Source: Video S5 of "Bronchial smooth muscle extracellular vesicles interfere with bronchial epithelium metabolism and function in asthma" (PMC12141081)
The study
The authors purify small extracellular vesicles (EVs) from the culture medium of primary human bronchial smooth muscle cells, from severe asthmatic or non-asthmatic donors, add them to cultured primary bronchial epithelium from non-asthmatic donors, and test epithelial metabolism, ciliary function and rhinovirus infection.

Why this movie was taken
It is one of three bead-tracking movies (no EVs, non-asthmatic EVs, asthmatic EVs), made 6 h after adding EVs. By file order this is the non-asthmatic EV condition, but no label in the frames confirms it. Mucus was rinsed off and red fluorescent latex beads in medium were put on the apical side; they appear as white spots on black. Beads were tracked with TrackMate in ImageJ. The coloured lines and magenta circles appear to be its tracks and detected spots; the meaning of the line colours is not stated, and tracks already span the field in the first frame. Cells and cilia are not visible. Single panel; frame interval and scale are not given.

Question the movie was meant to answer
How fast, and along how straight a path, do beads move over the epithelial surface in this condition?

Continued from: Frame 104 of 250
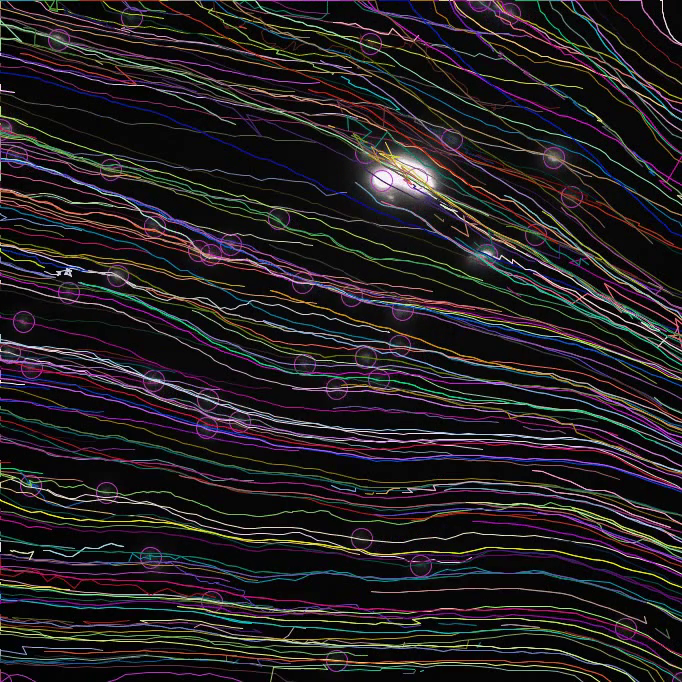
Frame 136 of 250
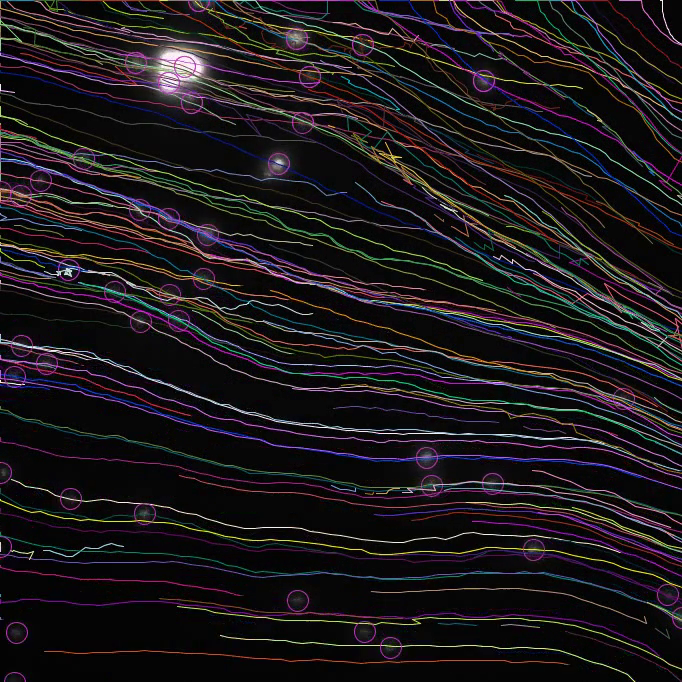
The epithelium keeps moving its load in one direction, and the liquid still decelerates as it spreads. Over 32 frames, five central beads hold formation and travel about 30% of the field width. On the converging side, a faster bead covers about 41%, slowing from roughly 1.4% to 1.0% per frame. Three beads in single file also close up as the front ones lag, as expected in a slowing stream.

The large aggregate covers about 34–38%. Its lobes stay together but swing round each other, the trailing one moving toward the faster converging side, so flow shear probably rotates one cohesive mass. The smaller clump now follows a separate, more central lane, directly showing streamlines fanning apart.

The bead held at the downstream knot for about 110 frames is finally cleared. Another bead reaches it around frames 121–124; one leaves at once, the other follows from about frame 130, and the knot is empty by frame 136. Its hold was therefore reversible, perhaps loosened by the contact, although earlier passers did not free it and the two beads could have swapped. Meanwhile a bead has settled at the star-shaped tangle since about frame 120, supporting local retention by mucus or ciliary tips. One fast-stream bead pauses, then advances at half its neighbours' pace, consistent with temporary adhesion. The missing fast-stream paths are another drawing gap.

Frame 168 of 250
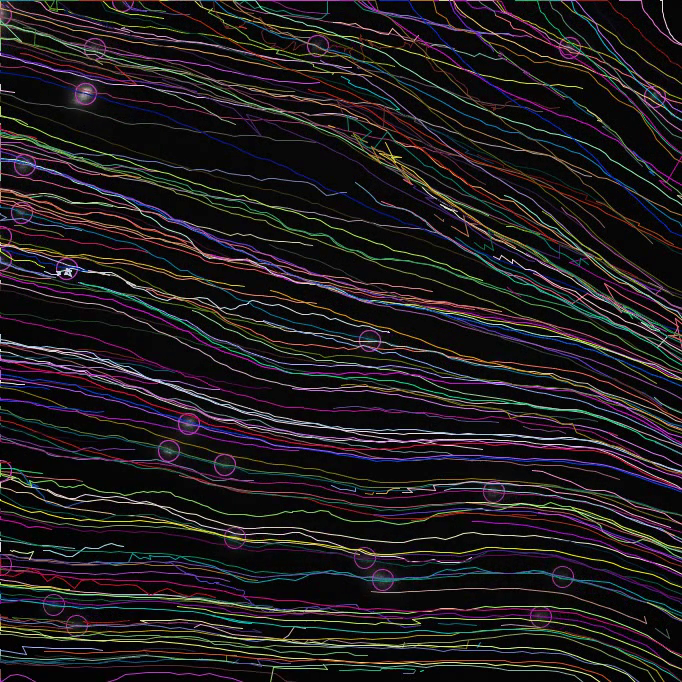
The epithelium finishes clearing the large aggregate, which leaves by the downstream edge between frames 163 and 168. Before its outline is clipped it moves about 1% of the field width per frame, slower than midfield. The smaller clump covers about 30%. The number of detected beads falls by roughly half, so fewer are arriving than leaving; that probably reflects a finite supply rather than weaker transport.

One upstream central bead slows from about 1.3% to 1.0% per frame as it enters the spreading paths, supporting deceleration by widening flow. Downstream central beads cover 27–29% and most fast-stream beads 43–46%. At the boundary between these regions, an outer bead overtakes its inner neighbour (39% against 35%), direct evidence of shear.

The bead at the star-shaped tangle stays put, and a passing bead merges with it optically, then continues. Retention therefore probably depends on that bead's own contact with mucus or cilia, not on a trap that catches everything passing.

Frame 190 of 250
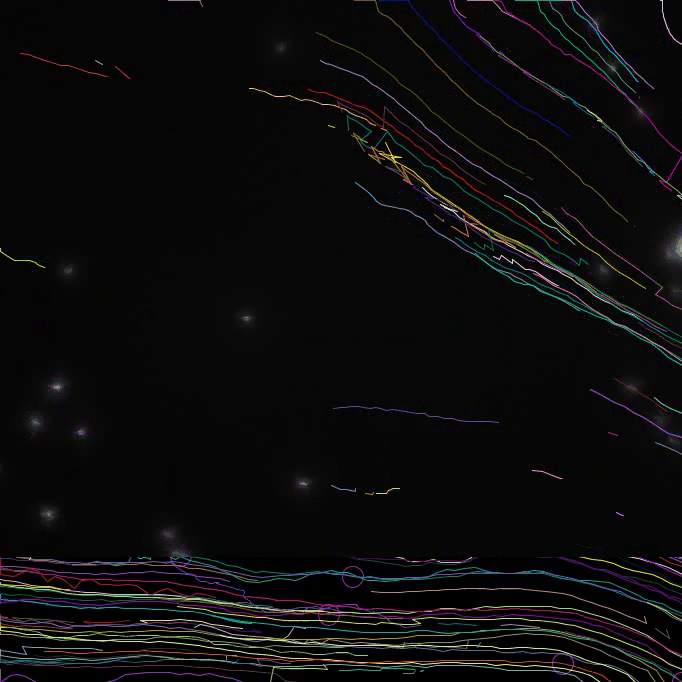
The epithelium keeps moving liquid at its established pace, and a new batch of cargo is arriving. The central trio travels about 20–21% of the field width over 22 frames, a bead in the next lane outward about 28%, and fast-stream beads about 30–31%. The trio shows how the flow spreads: it has shortened along the flow while widening across it, as liquid should when it slows and fans out at roughly constant depth. This strengthens flow geometry as a cause of the slowing, though uneven ciliary drive could add to it.

The smaller clump leaves downstream at about 0.9% per frame. At the upstream edge another bright aggregate and several beads appear, so the earlier fall in bead number probably reflected patchy supply rather than exhaustion.

The bead at the star-shaped tangle stays put. On the converging side, another creeps only about 5%, probably dragging on residual mucus or ciliary tips.

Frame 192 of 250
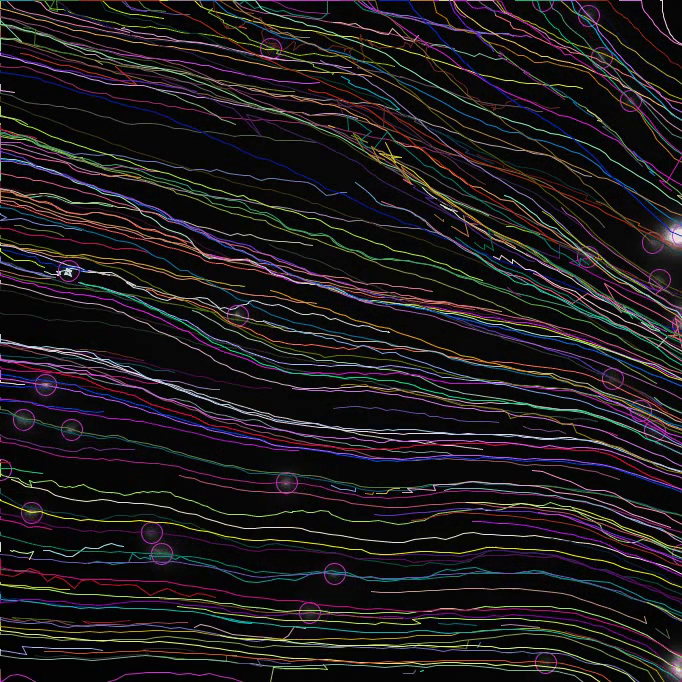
The epithelium's one-way flow is unchanged over these two frames, and more cargo is entering on it. The central trio advances about 1.5–1.7% of the field width, a bead in the next lane outward about 2.4%, fast-stream beads about 2.6–2.9%, and beads just inside the crowded upstream edge about 2.7–3.1%. These match the earlier pace of each region, so ciliary drive, or any bulk drift adding to it, appears steady.

The bright aggregate comes further in along the crowded upstream lanes, while a second bright object, probably another clump, appears at the upstream end of the fast stream. Supply in two separate lanes supports patchy delivery, perhaps of beads held together by residual mucus, rather than exhaustion.

The bead at the star-shaped tangle still does not move while the bead upstream of it advances about 1.3%, consistent with local tethering. Two steps are too few to show whether the new clumps change transport.

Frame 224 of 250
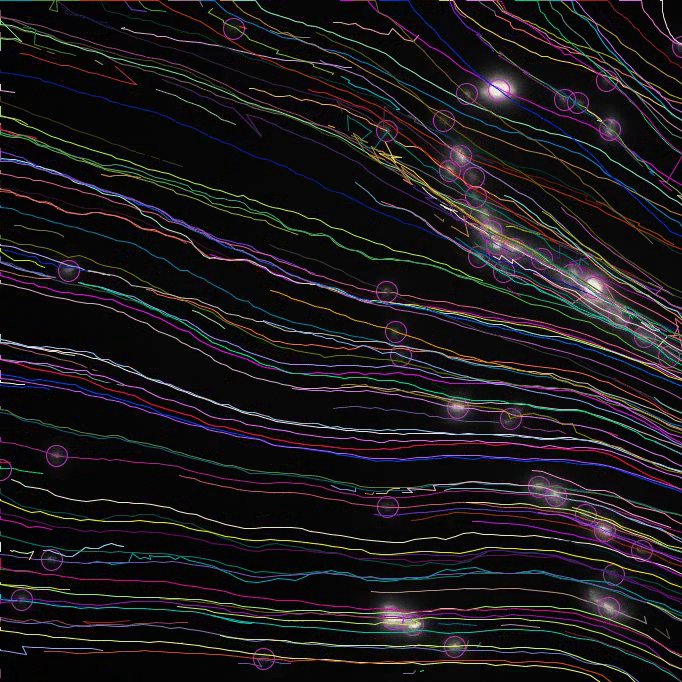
The epithelium's flow now brings in a large pulse of cargo while losing some pace. Compared with earlier beads at the same places, beads from about frame 210 run roughly a tenth slower: about 7% slower in the fast stream, 10% in the central lanes and 15% on the converging side. The unequal loss argues against a change in frame timing alone. Ciliary drive or bulk drift may be weakening, or the cargo may load the flow, but the beads cannot tell which.

Along the crowded upstream lanes, bead clumps and single beads enter as a nearly continuous string, by now over 40% of the field width long. Residual mucus may form a strand linking them, or the converging flow may simply have funnelled separate clumps into one lane. The string lies over many zigzag tracks, again favouring linking errors.

Size does not set speed. The fast-stream clump and single beads nearby all cover about 41–42% of the field width over 32 frames, while the aggregate on the converging side and a bead beside it both cover 34–35%. That aggregate slows from about 1.1% to 0.9% per frame and the string's front from about 1.4% to 1.1%, more than spreading alone need explain if the whole flow is slowing.

The star-tangle bead stays put. A passing bead reaches it at about 0.8% per frame and merges with it optically, so whether it sticks is unclear.

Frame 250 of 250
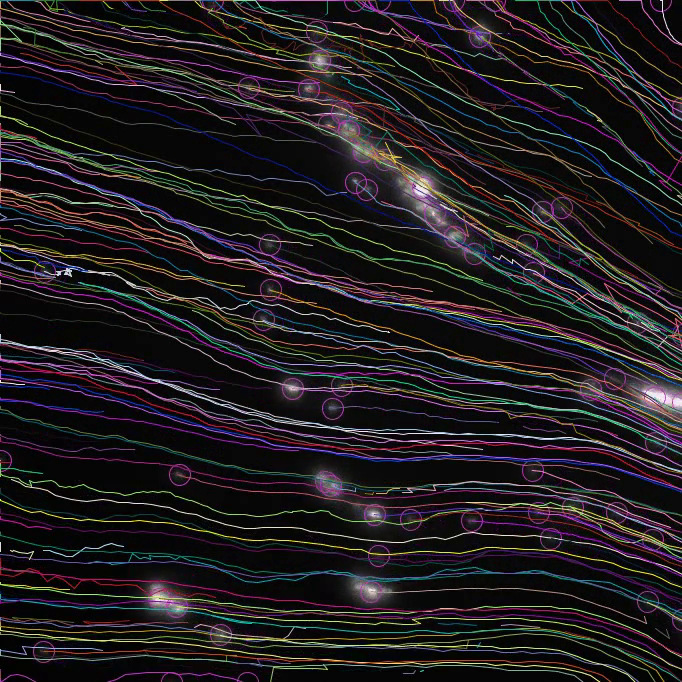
The epithelium ends the recording still moving its load one way, but more slowly than before. Fast-stream beads and clumps now make about 1.3% of the field width per frame where earlier beads made 1.4%, and central and converging lanes run about 15–20% below their earlier pace. Single beads and clumps slow alike, so the liquid itself has probably slowed, through weaker ciliary drive, fading bulk drift or the load of incoming cargo.

The spreading flow also compacts the bead string. Over 26 frames its bright core travels about 29% of the field width but its front only about 25%, closing their gap by roughly 4%. The string shortens and swings without breaking up, so a tether is not excluded, but deceleration alone could do this. The central trio (18–21%) widens across the flow.

Retention again proves reversible. After the passing bead reaches the star-tangle bead, one bead leaves downstream around frame 230 and the other creeps about 3% away. A nudge may have freed a mucus or ciliary-tip contact, although the two could have swapped places.

The string's tail has now entered, and another large aggregate follows, so supply remains patchy. Paths are still long and gently curved; attributing speed or straightness to EVs requires the companion movies under the same conditions.

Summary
In airway epithelium, multiciliated cells use dynein-driven cilia to sweep liquid and mucus along the surface. Here the unseen cilia, perhaps aided by bulk drift, carried beads one way throughout, with no widespread pause or reversal. Regional pace was nearly steady until about frame 150: about 0.9% of field width per frame in the downstream centre, 1.2–1.5% upstream, and 1.3–1.5% in the fast stream. It then fell, so that after frame 210 beads ran about 7% (fast stream) to 15–20% (converging side) slower than earlier beads at the same places. Central beads also slowed where streamlines fanned apart.

A large aggregate entered around frame 69, kept local speed, slowed in the spreading flow (frames 99–136) and left by frame 168. Fresh clumps arrived from about frame 190, including a long string. A few beads stalled and later moved on: one near the centre (released about frame 20), one at the downstream knot (about frames 18–130) and one at the star-shaped tangle (about 120 until after 224).

The image in frame 1 matches frame 250, so its bright patches are the late string and clumps, not the starting state.

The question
Largely answered in relative units. Among 137 free beads followed for at least 30 frames, median speed was 1.07% of the field width per frame (5th–95th percentile 0.92–1.44%), and net displacement over path length was 0.98 (0.97–0.99). These were freely moving, trackable beads, so stuck ones are left out. Without scale or frame interval, speeds cannot become µm/s. Zigzags at aggregates are mostly linking errors and would lower computed straightness. In one companion movie beads moved at about 0.85% per frame with equal straightness; in the other about 3.4%, from only 25 short tracks. Intervals may differ, each is one field and no condition is labelled, so this is not evidence of an EV effect. Ciliary drive is not separated from drift.

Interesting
1. The flow spreads and slows: a bead trio shortens along the flow while widening across it (frames 168–190), and in the fitted flow sideways spreading roughly balances slowing, as in liquid of similar depth. That is continuity, not a cause; weaker downstream cilia would also do it. I am confident of the pattern only. Depth-resolved bead tracking plus high-speed imaging of beat frequency and direction in the same field would test it; blocking dynein would reveal drift.

2. Some beads stick and later move on. Several holds ended soon after another bead arrived (frames 100–104, 121–130 and 224–230), but other passers freed nothing and the central bead left alone. Mucus remnants or ciliary tips may hold them. I am confident of stalling and release, not of nudging. Mucin and cilia labelling, mucolytic washing and non-adhesive beads would help.

3. The whole flow loses pace late, unequally between regions, so frame timing alone is unlikely. Fading ciliary beat, settling of added medium or cargo load could explain it. I am fairly confident of the slowing, not its cause. Simultaneous beat-frequency recording and a longer movie without added beads upstream would test it.

4. Aggregates travel as fast as nearby single beads, and the first rotates without separating (frames 99–136). Residual mucus may bind them. Matching speed is fairly secure; mucus is a guess. Mucin staining and pre-dispersed beads would test it.

